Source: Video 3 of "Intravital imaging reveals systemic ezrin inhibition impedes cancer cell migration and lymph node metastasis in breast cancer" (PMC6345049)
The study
The authors use intravital microscopy in tumor-bearing lymphatic reporter mice to study breast cancer cells inside lymph node metastases, and test a small-molecule inhibitor of ezrin, a protein linking the actin cytoskeleton to the membrane.

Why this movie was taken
It shows the tumor-draining inguinal lymph node of a live, anaesthetised female prox1-mOrange2 mouse about 20 days after subcutaneous injection of GFP-EO771 LMV mouse mammary carcinoma cells. It appears to be the control condition without inhibitor (the next video is the inhibitor one), but the caption does not state the treatment. Green: GFP-expressing cancer cells. Orange: prox1-mOrange2, lymphatic endothelial cells. Single panel, spinning-disk confocal, 20x objective, maximum projection of a thin z-stack (4-6 µm). The printed clock runs from 0 to about 1 h 37 min over 47 frames, about 2 min per frame if evenly spaced. A scale bar is drawn, but its length is not given.

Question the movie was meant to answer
How do cancer cells behave over time within the draining lymph node, individually and relative to the labelled lymphatic structures?

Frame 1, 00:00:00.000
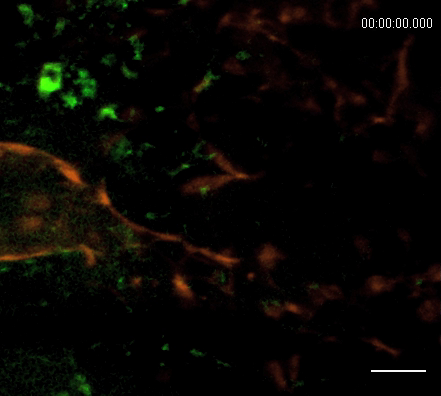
Afferent lymph carries tumour cells into the draining node, where it filters through sinuses lined by lymphatic endothelium around lymphocyte-rich tissue. Cells that arrive can stay in a sinus, cross its lining into the tissue, or leave through efferent lymph. The movie tests which of these the EO771 cells do, and whether they crawl. Crawling would depend on the actin cortex, which ezrin ties to the membrane.

Prox1-mOrange2 endothelial cells form two thin walls that converge like a funnel, probably a sinus or collecting lymphatic cut lengthwise. The thicker stretches are probably cell bodies, and the break in the upper wall could be a real opening, very thin endothelium or a part outside this thin optical slice. Scattered endothelial pieces deeper in the node are probably sinus branches cut at other angles.

The brightest GFP-positive cells lie outside this lumen, on the upper wall's side, so some tumour cells seem already to be in the node tissue or in an unlabelled space. One is compact, with a GFP-poor pocket that may be a vacuole or the nucleus. Dimmer, irregular pieces nearby could be out-of-plane cells, tumour debris or phagocytes that took up GFP. A single frame cannot show which of them move.

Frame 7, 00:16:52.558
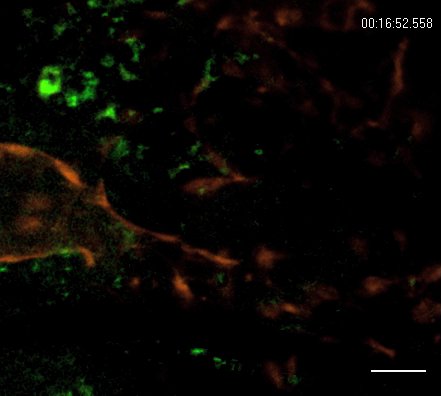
Most of the tumour cells are holding their positions over these 17 minutes rather than streaming through the node. The bright compact cell stays put beside the upper endothelial wall and keeps its GFP-poor pocket, so that pocket is a lasting part of the cell, nucleus or vacuole. Its dimmer neighbour, in pieces at first, ends as a curved rim. That could be a cell slowly changing shape, but the imaged depth shifted by about 7 min and drifted back, which could also bring in another part of it.

The same shift offers a look through the vessel. Prox1-mOrange2 haze with rounded unlabelled pockets appears between the walls, then the original view returns. The pockets are probably unlabelled cells, perhaps leukocytes, or gaps in an endothelial sheet seen face-on. The break in the upper wall widens and narrows with depth, so its apparent width does not show endothelium opening. No GFP-positive cell visibly crosses it. Slow crawling remains possible.

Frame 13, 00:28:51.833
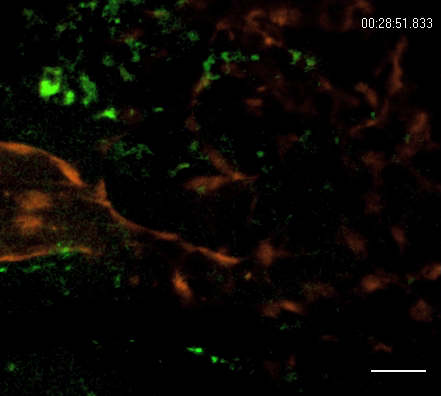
One GFP-positive body crosses the tissue on the far side of the lower wall, while the other tumour cells show no clear travel. It comes into the field at about 23-25 min and heads toward the funnel's wide end and the lower wall. From 25 to 29 min it covers about two-thirds of a scale bar along a nearly straight path, about a third of a bar per two-minute frame. The endothelium barely shifts, so this is real movement. It could be a crawling leukocyte carrying tumour GFP, a fast tumour cell, or a body carried in an unlabelled channel.

Elsewhere, slow drift in depth explains most change. The compact cell stays beside the upper wall, though the GFP rim around its pocket dims. Its neighbour's curved rim breaks into a small bright piece and a dimmer strip, as a retracting cell or a new slice would look. Endothelium far from any tumour cell changes too: the lower wall's hooked tip straightens, and two oval bodies between the walls brighten in place, probably endothelial cell bodies in the vessel's roof or floor.

GFP patches emerge in place beside the endothelial pieces bordering a dark, rounded region, perhaps a lymphocyte-filled area edged by sinus, so they are probably resident cells or debris. No GFP-positive cell visibly crosses a wall.

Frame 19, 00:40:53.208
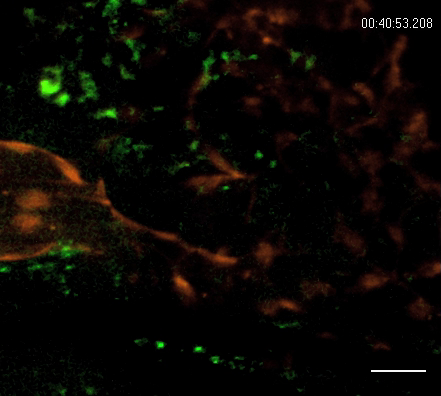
A second small GFP-positive body now travels while the endothelium stays nearly fixed. On the far side of the lower wall, within a thin row of GFP spots, the brightest spot lengthens until about 31-33 min. By 35 min a separate bead lies along the row toward the funnel side. It slows and nearly stops by 41 min, about two-thirds of a scale bar from the spot it left, which holds its place. This start-and-stop path suits a small cell crawling or squeezing along a narrow track, perhaps a tumour-cell fragment or a leukocyte carrying tumour GFP. Lymph carriage is possible, though the other spots do not follow.

The earlier, faster body keeps its heading and leaves the field by about 33 min. Two other GFP spots show near the V-shaped endothelial piece for one frame each, at 35 and 41 min, so some bodies may pass through this thin slice between frames.

The small bright piece beside the compact cell edges slowly toward it and rounds up, so it may be a separate cell or a protrusion. The compact cell itself stays put, and no GFP-positive cell visibly crosses either wall.

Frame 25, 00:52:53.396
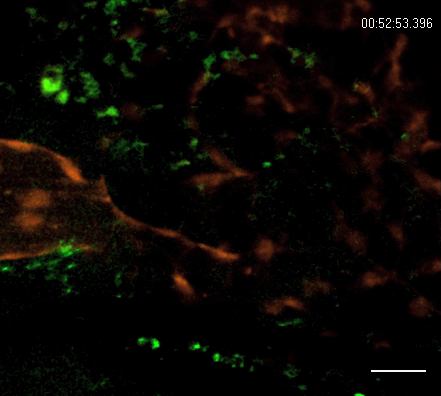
The tumour cells remain mostly parked, while a few small GFP-positive bodies keep moving on their own. The clearest case lies beyond the V-shaped endothelial piece, where two spots shift together, away from the funnel, and turn about each other: one dips as the other rises, at nearly constant spacing. The V barely moves, so drift cannot explain it. The shared motion suggests two GFP-rich parts of a single cell, perhaps a phagocyte carrying tumour material or a dim tumour cell, though two separate cells remain possible.

On the far side of the lower wall, the bead that had nearly stopped still creeps away from the spot it left, by about a tenth of a scale bar. The last spot in the row brightens and extends toward it, so the gap between them shrinks by nearly half. Two bodies closing on each other are hard to explain by a common lymph flow.

The compact cell and its small companion hold position, so their earlier approach has stalled. The GFP body against the lower wall brightens in place and looks branched, as a resident phagocyte or a spread tumour cell would. GFP patches emerging on deeper endothelium show no route of arrival, and no GFP-positive cell visibly crosses a wall.

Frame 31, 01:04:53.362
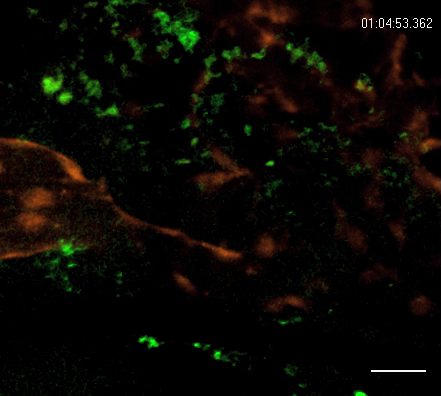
The tumour cells are still mostly parked, and the largest change is a GFP-bright clump coming into view in the tissue beside the dark, endothelium-edged region. From about 59 min it brightens and spreads as irregular lobes around a fixed spot, with no visible path from a vessel. It is probably one or more resident cells entering the optical slice, although movement through depth would look the same.

Beyond the lower wall, the once-fast bead meets the end spot of its row at about 55 min, and the two stay together as one lobed body. Either two bodies have come into contact, or two GFP-rich parts of one cell have drawn together. The joined body then holds position. Beyond the V, one spot remains nearly still while its partner fades. Movement followed by a lasting stop favours crawling over steady lymph transport.

Slow tilt or drift fits the rest: GFP patches multiply along the dark region's endothelial border and deeper in the node, while several Prox1-mOrange2 bodies fade. The GFP body on the lower wall holds its place and brightness. The compact cell stays put as the rim around its pocket largely disappears, probably because the slice now passes beside the pocket. No GFP-positive cell visibly crosses an endothelial wall.

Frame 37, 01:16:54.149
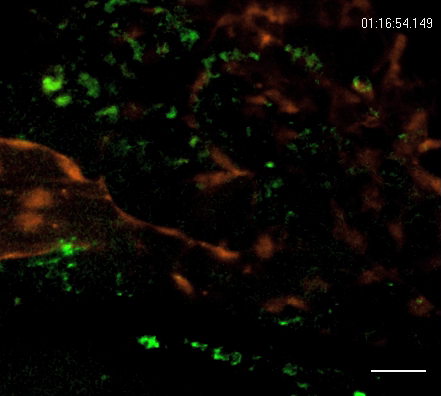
One small GFP-positive cell now leaves an endothelial edge and crawls into the tissue while its neighbours stay parked. It begins against the Prox1-mOrange2 border of the dark, rounded region and creeps away from about 1 h 09 min. It moves fastest, rounded and bright, at about 1 h 11-13 min, then nearly stops by 1 h 15 min and becomes more irregular. It covers roughly a third of a scale bar toward the other tumour cells, while the endothelium stays nearly still. This stop-and-go departure suggests active migration, by a tumour cell or a leukocyte carrying GFP. It does not show that the cell crossed the endothelium.

Two more GFP-positive bodies come in from the funnel's wide end, on the far side of the lower wall. One seems to cover almost half a scale bar in six minutes from 1 h 09 min and is gone by 1 h 17 min; the other enters by 1 h 15 min and pauses.

The large clump fades in place after about 1 h 11 min, probably leaving the slice rather than dispersing. Only a faint part of the compact cell's lost rim returns. At the inner end of the lower row, far from the bead, a faint GFP ring brightens, probably a resident cell coming into focus.

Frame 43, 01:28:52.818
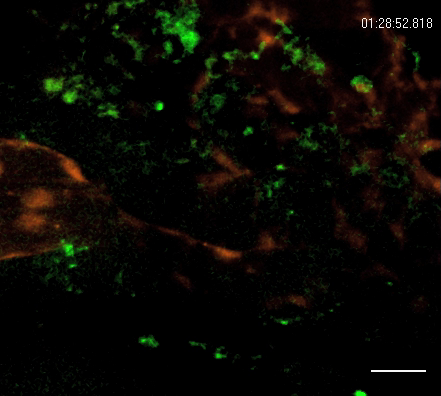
The small GFP-positive cell that left the endothelial border pauses, then crawls again. It barely advances until about 1 h 21 min while becoming compact and brighter, creeps until 1 h 25 min, then speeds up, covering nearly half its roughly quarter-scale-bar path in the last two minutes. It heads toward the parked tumour cells and now overlies a thin GFP-positive strand that already lay in its path. Contracting its actin cortex before pushing forward could explain the rounding, but actin is unlabelled and the cell's identity is unproven.

The body that came in from the funnel's wide end also moves in bursts. It jumps about a quarter of a scale bar by 1 h 19 min, pauses, jumps again by 1 h 23 min, then fades by 1 h 29 min, about 0.6 scale bar from its first pause and farther from the lower wall. Beyond the V-shaped endothelial piece, the remaining spot creeps about a fifth of a scale bar away from the funnel. Three bodies heading different ways over nearly still endothelium argue for independent crawling rather than drift or a shared flow.

The large clump brightens again at its former spot from about 1 h 23 min, supporting resident cells moving in and out of the slice. Depth drift probably also explains the fading funnel wall and lower row. No GFP-positive cell visibly crosses a wall.

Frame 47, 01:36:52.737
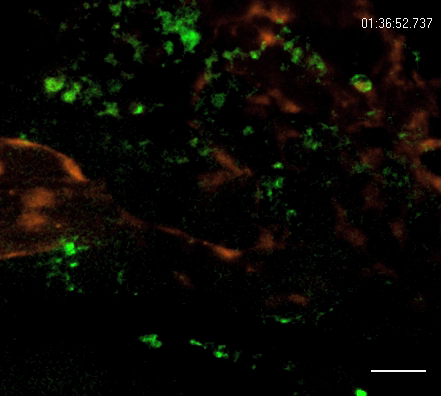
The small GFP-positive cell that left the endothelial border finishes its crawl by joining the parked cells. It stretches and moves fastest until about 1 h 31 min, slows over the next four minutes, and is nearly still by 1 h 37 min, after covering over a third of a scale bar. The thin GFP-positive strand it had overlain reappears behind it in its old place. The strand was there from the start of the movie, so it is not a tail the cell left behind. It is probably the process of a resident cell or a GFP-coated fibre, and whether the cell gripped it is unknown. The changing shape and speed still favour active crawling over carriage by lymph.

The cell stops over a faint Prox1-mOrange2 patch beside an irregular GFP-positive cell. They seem to touch at about 1 h 35 min, but a gap reappears, so lasting contact is not shown.

The spot beyond the V barely moves now, and the funnel walls and large clump hold position. In this node, most GFP-positive cells therefore stay put while a few crawl in bursts. No wall crossing is visible, and the movers' identity remains unproven.

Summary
Lymph carries tumour cells into the draining node, where they can lodge in sinuses, enter the tissue or leave. Here most GFP-positive cells stay parked for 97 minutes. The compact cell beside the upper funnel wall never travels; the rim around its GFP-poor pocket fades stepwise and only faintly returns, probably as the slice moves past it. The large clump brightens, fades and brightens again at one spot, which supports slow changes of imaging depth. The Prox1-mOrange2 endothelium holds its overall layout.

A few small GFP-positive bodies move. The fastest crosses the tissue beyond the lower wall at about a third of a scale bar per two minutes and leaves the field by about 33 min. A bead nearby travels about two-thirds of a scale bar between about 31 and 41 min, creeps, and joins the end spot of its row at about 55 min. Two spots beyond the V-shaped endothelium shift together by 53 min; one creeps again by 1 h 29 min. From about 1 h 09 min another cell leaves an endothelial border, pauses, and covers nearly a scale bar before stopping near parked cells by 1 h 37 min, while a body from the funnel's wide end advances in jumps. The starts and stops suit crawling better than steady lymph flow; the fastest body, seen only briefly, could be either. New GFP patches mostly emerge in place.

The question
The movie answers this partly. GFP-positive cells in this node behave individually: most hold position, while a few move in different directions as nearby endothelium stays nearly fixed. The parked compact cell shows in all the frames above. The bead's displacement shows between 28:51 and 52:53, and the border-leaving cell's later path between 1:16:54 and 1:36:52.

Several GFP-positive cells sit against Prox1-mOrange2 structures, but none visibly crosses a wall. Thin optical slices, depth drift and two-minute frames could hide crossings or mimic arrival and shape change. GFP alone does not separate tumour cells from phagocytes carrying their GFP: in melanoma-draining nodes, subcapsular sinus macrophages take up fluorescent tumour particles (PMC4358226). One movie of uncertain treatment cannot show ezrin's role.

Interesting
1. A GFP-positive ring caps the end of a Prox1-mOrange2 body deep in the node, faint at 52:53 and clear by 1:16:54 and 1:36:52. A tumour cell or sinus macrophage could be wrapping endothelium, or the two could merely overlap in projection. I am fairly sure of the pattern, unsure of its cause. Deeper z-stacks with a macrophage label would test it.

2. The GFP-positive bodies fall into two groups. The compact cell, its companion and the irregular cell the crawler reaches give nearly twice as much signal in the mOrange channel, relative to GFP, as the clump, the lower row and the border-leaving cell (about 0.35 against 0.2 after removing local background; 1:04:53 and 1:28:52). The first group could be autofluorescent phagocytes, dying cells or cells overlying faint endothelium. The difference is measured; its cause is a guess. Spectral imaging with a macrophage label and a GFP-free node would test it.

3. GFP spots beyond the lower wall keep a thin row, and the bead travels along it (28:51 to 52:53). An unlabelled track, such as a reticular fibre, capsule edge or vessel, could guide it. The alignment is clear; the guide is a guess. Collagen second-harmonic imaging and a blood-vessel label would test this.

